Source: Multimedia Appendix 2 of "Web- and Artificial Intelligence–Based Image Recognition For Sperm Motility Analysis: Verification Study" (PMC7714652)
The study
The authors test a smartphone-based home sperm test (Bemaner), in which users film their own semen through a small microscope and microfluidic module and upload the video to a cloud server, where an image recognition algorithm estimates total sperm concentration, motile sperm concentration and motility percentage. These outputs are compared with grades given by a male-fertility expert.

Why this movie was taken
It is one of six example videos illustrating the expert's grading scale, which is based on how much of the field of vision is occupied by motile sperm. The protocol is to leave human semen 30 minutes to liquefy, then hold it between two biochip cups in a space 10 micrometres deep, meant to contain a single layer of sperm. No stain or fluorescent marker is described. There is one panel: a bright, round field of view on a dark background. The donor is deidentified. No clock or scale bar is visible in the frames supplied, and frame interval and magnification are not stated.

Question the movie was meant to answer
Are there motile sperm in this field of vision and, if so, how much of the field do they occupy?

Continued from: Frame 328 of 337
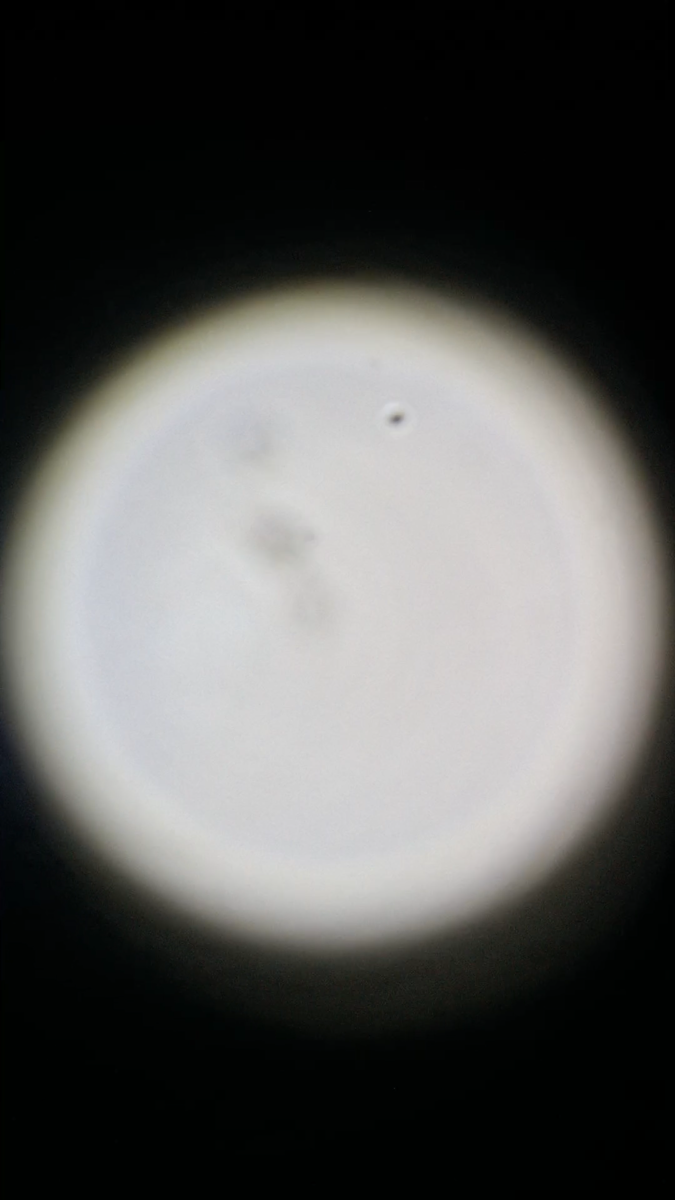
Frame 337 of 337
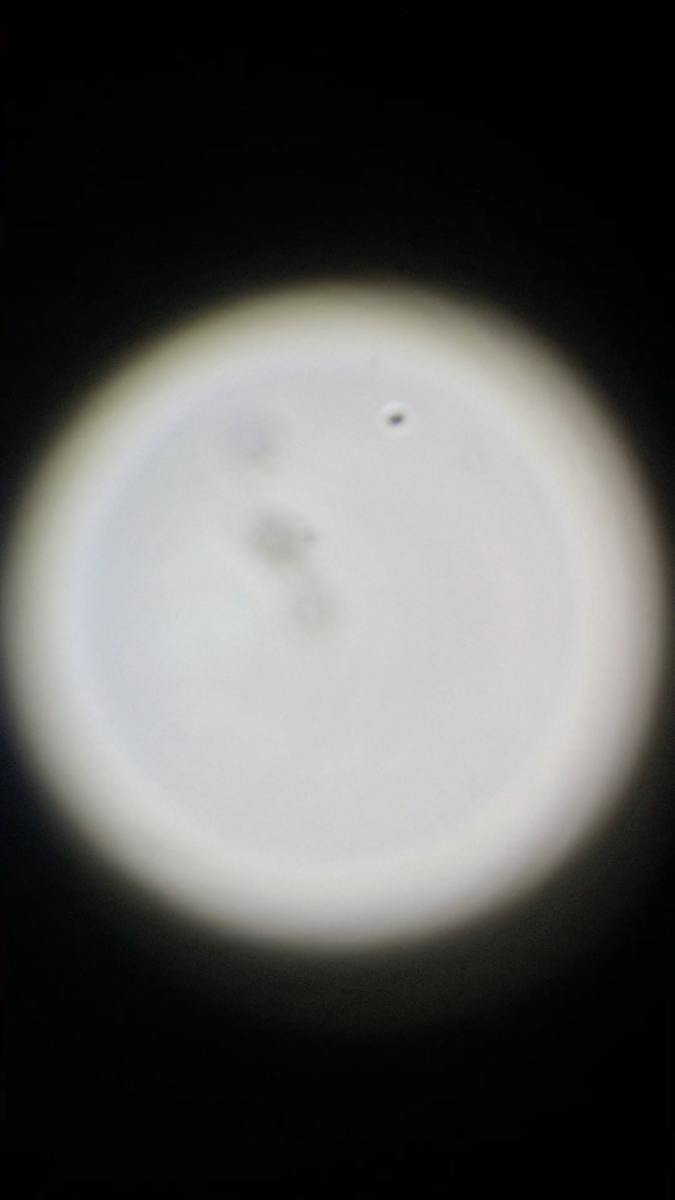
The movie ends without any visible sperm propulsion: over these last nine frames (about 0.3 s at a guessed 30 frames per second) no cell swims in or enters. The field dims slightly as a whole, and the dirt and shadows jump together by a fraction of a cell's length near the end and settle back, so both changes belong to the camera and not to cells.

Across the full record, about 11 s, motile sperm occupy none of this field, which answers the question asked. The cause stays open. No object here can be assigned to the semen: the sharp body, its companion speck and the shadows are dirt in the instrument, and the remaining speck is unidentified. The ejaculate could hold no sperm or very few, or unseen immotile ones in a badly focused layer, or the chip could be poorly filled. Refocusing on more fields and examining a centrifuged pellet would test for azoospermia, and a vitality stain would separate dead sperm from living ones with idle flagella.

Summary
Human sperm swim when dynein motors, fuelled by ATP, bend the flagellum, but they can do so freely only after PSA has cut the semenogelin gel of fresh semen. In a 10 µm chamber, working sperm should show as heads that travel, roll or at least twitch. None does here, in any of the 337 frames. From frame 1 to frame 337 the field holds no recognisable sperm. Its one sharp, elongated body, the speck beside the largest shadow and the blurred shadows all recur in the study's films of other samples, the body with the same size and tilt, so they are dirt in the instrument and not part of the semen. Apart from tiny optical shifts (around frames 119 to 143, and at 336), only overall brightness changes, as camera exposure would cause. The record lasts about 11 s if the phone recorded at 30 frames per second (a guess). In that many frames a sperm keeping the pace of the fastest one followed in the grade 1 film would cross more than half the field, and even sperm slowed by room temperature should visibly progress or beat.

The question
No motile sperm are visible, so they occupy none of this field. For this field the movie answers clearly: no moving cell, slow or brief, could be followed across the central field, whereas the grade 1 film yields several swimmers in the same way, even when blurred by about a head length. Only gross defocus could have hidden swimmers like those. For the donor's semen the movie answers only partly. It cannot separate azoospermia, very few sperm, pale immotile sperm out of focus, or a poorly filled chip. Sperm heads in the companion films suggest a field about half a millimetre wide holding about 2 nL, in which even a low-normal sample should average some 30 sperm. Chance alone is thus an unlikely explanation, if the chip was filled evenly and focused.

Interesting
First, heads are missing as well as swimmers. In companion films heads and tails, moving or still, are resolved at this magnification; here there is none. This could mean azoospermia or severe oligozoospermia rather than paralysed sperm. Confidence is low, since focus and filling are unproven. Several refocused fields, a laboratory count and a centrifuged pellet would test it.

Second, the most cell-like object is not a cell. The sharp body is two to three times the length of a sperm head and persists from sample to sample. I am confident of this. It means that the field's only sharp object can prove neither that semen is present nor that the sperm layer is in focus. Filming an empty chip, or cleaning the optics, would confirm it.

Third, the other signs of a loaded chip are missing too: no round cells, fine particles, scratches or streaks, and no glints of sperm in the dark surround, all of which occur among the companion films. This points to a layer out of focus or a poorly filled or absent chip at least as much as to sperm-free semen. Confidence is moderate that something beyond sperm is missing, low as to why. Adding tracer beads, checking the chip's filling and refocusing would separate these.

